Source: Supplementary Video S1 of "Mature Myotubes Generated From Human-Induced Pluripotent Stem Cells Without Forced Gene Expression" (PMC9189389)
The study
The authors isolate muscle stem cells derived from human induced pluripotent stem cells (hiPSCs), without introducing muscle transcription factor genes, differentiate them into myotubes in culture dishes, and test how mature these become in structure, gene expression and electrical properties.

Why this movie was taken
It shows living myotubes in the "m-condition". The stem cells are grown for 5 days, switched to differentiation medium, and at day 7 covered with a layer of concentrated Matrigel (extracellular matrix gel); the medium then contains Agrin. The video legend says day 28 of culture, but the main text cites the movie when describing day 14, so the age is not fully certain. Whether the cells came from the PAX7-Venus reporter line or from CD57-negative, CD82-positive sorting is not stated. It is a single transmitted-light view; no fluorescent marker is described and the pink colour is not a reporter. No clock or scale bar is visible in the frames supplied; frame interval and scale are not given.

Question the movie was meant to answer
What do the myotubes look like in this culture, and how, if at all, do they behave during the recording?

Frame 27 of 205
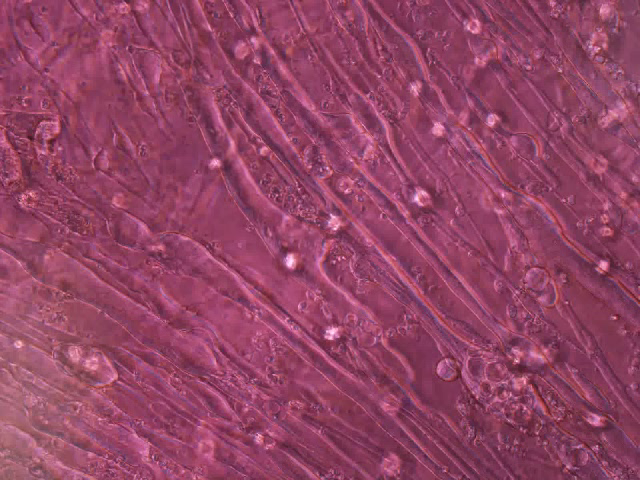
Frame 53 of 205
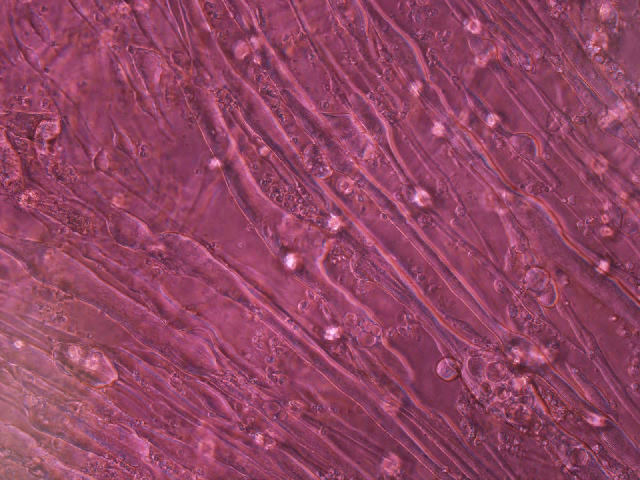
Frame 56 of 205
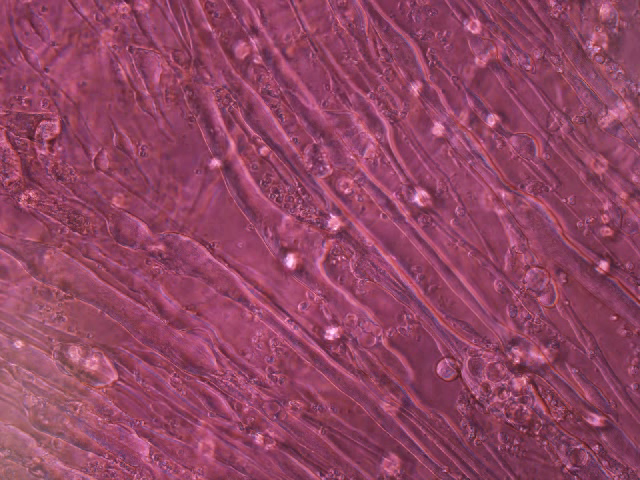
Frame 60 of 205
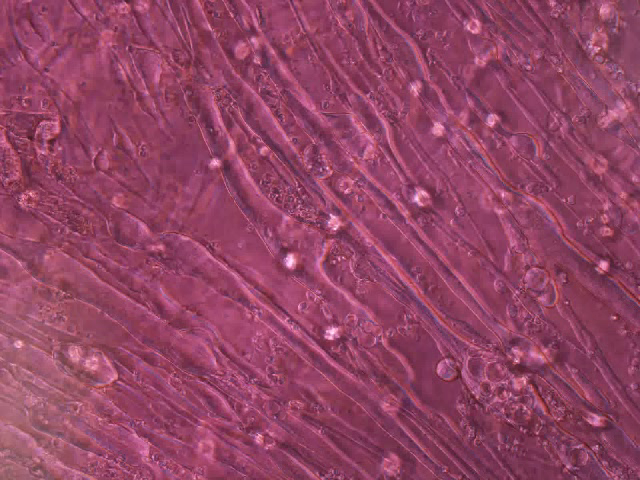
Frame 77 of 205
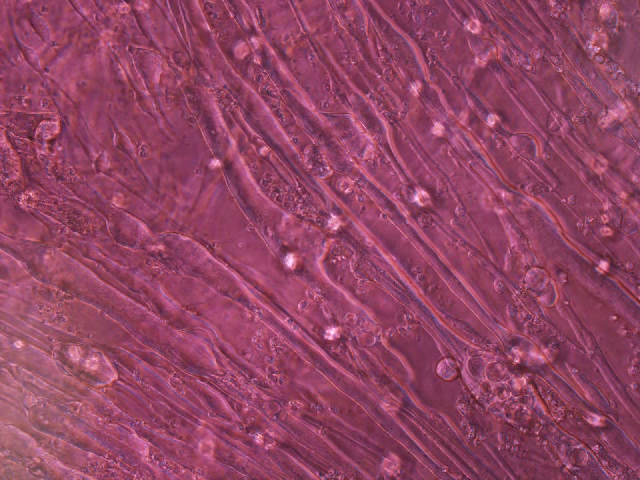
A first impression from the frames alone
Broad and far wavy tubes may be loosely phase-related, despite the notes' conclusion of independence. From the notes, the broad tube's onsets are near 27, 50, 76, 106, 133, 160 and 194, and the far wavy tube's near 30, 53, 73, 94, 114, 134, 157, 176 and 198. Six of the seven broad onsets lie within about four frames of a far wavy twitch (only 106 does not), and the average intervals, about 28 and 21 frames, are close to 4:3. With a 21-frame rhythm, about 9 in 21 random onsets would fall that close, so six of seven is more than expected, though the pattern was picked after the event and timing is uncertain by about three frames. The order changes (far wavy after, after, before, after, before, after), which rules out simple triggering but not weak phase attraction. In other oscillators, weak coupling can pull phases together without fixing the order. Possible couplers here are residual gap junctions, matrix strain, potassium or ATP. Coincidence of two near-commensurate rhythms remains a serious alternative.

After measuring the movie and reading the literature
Two twitching muscle tubes: no proven coupling
Two muscle tubes in one dish twitch with their own steady rhythms, and the hint that they pull each other into step is no longer statistically convincing once a timing fault in the video file is allowed for.

Tests that would settle this, a long recording or blocking the coupling, cannot be run on one short movie. What follows covers one pair: 7 twitches of the broad tube and 10 of the far wavy tube.

Myotubes in this dish twitch spontaneously, each at its own pace. Four units were tracked, with 27 twitches in all. The reader's onset list is accurate as displayed, except for a missed wavy twitch at frame 10. The mean intervals, 27.7 and 20.8 frames, are indeed near 4:3.

The claim rests on differences of three or four frames, so file timing matters. Every tenth frame is a keyframe followed by two nearly frozen frames. Eight of 27 onsets fall exactly on keyframes and none on the two frames after. Seven of seven twitches in progress at a keyframe disappear there. The keyframe picture therefore belongs two or three frames later.

As displayed, six of seven broad onsets lie within four frames of a wavy one (window-scanned p 0.005-0.010). With onsets refitted from the decay, two of seven do; without any fit, three to five do. Six still lie within five frames. The scan p becomes 0.07 (0.02-0.23 with jitter), about 0.35 allowing for six pairs. There is no 4:3 locking (p = 0.43) and no clear one-to-one locking (p = 0.13).

Some results point the other way. The lower-left tube lies within 6.5 frames of a wavy twitch in six of six events, p = 0.013, about 0.08 after six-pair correction, and correcting the times strengthened it. Keyframe snapping does not inflate coincidence on average in simulation. Power is low. So the coupling is unproven, rather than disproved.

Mechanical carry-over looks small: at four lone twitches the other tube moves 0.02-0.09 pixel, against 0.83-1.26 in the twitching tube. Electrical or chemical coupling is invisible in transmitted light and untested.

The source paper says that the myotubes self-contract; none of its four figures or the supplements examined plots contraction timing. The nearest paper opened, PMC5095645, records overt concomitant bursts in rat myotubes and discusses electrical independence; PMC6190753 shows rather random spiking giving way to synchrony in mouse. Nothing new is established. Separately paced tubes with a chance near-commensurate ratio is the best reading, about 80%; weak attraction, about one in ten.

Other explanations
1) Weak phase attraction by gap junctions, ATP or potassium. For: 6 of 7 within 5 frames; lower-left versus wavy 6 of 6 within 6.5. Against: neither survives correction for six pairs at 0.05, no phase or 4:3 locking, lag sign varies (5 positive, 2 negative). Couplers untested. About 11%.
2) Mechanical entrainment through sheet or gel. For: shared Matrigel layer. Against: the other tube moves 0.02-0.09 px at 4 lone twitches; strain below that, or out of plane, is not excluded. About 4%.
3) Common drive. Against: four units with mean periods of about 21, 28, 37 and 46 frames. About 4%.
4) Twitches themselves a codec artefact: excluded; many blocks along each tube move together, and 19 of 27 onsets fall outside keyframes.
Against my own artefact account: simulated keyframe snapping of independent rhythms does not inflate coincidence on average (0.0045 against 0.0038). It is only in this recording that the shift carried pairs across the 4-frame limit, which is itself arbitrary.

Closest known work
Nearest opened: PMC5095645: rat myotubes on electrodes; concomitant bursts in most cultures and subthreshold spread attributed to incomplete fusion; cites earlier work concluding that myotubes are electrically independent. Same: aneural myotubes, coupling versus independence. Differs: electrical, rat, overt synchrony.
PMC6190753 (opened): mouse myotubes; electrodes spike somewhat randomly at day 19, synchronised across the chip by day 31. Differs: species, readout, overt synchrony.
PMC7712960 (opened) and PMC4672046 (opened): human pluripotent-cell myotubes contract spontaneously; no pairwise phase analysis in the passages read.
PMC5760720 (abstract only): spontaneously contracting hPSC myotubes in 2D.
Left as new: nothing established; only an untested hint of weak attraction in one movie.

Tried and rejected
Global drift (at most 0.2 px). Raw onset times at face value (rejected: keyframe fault). First fit without a common zero (wavy offset 0.72 frame; checks superseded by 21 and 31). One-to-one oscillator simulation for power (uninformative). 'Broad 76' motion in a check (baseline from another keyframe group, wavy firing at 73). One-to-one and 4:3 locking tests (p 0.13 and 0.43). All six pairs scanned after correction: p 0.07, 0.25, 0.34, 0.84, 0.013, 0.75.

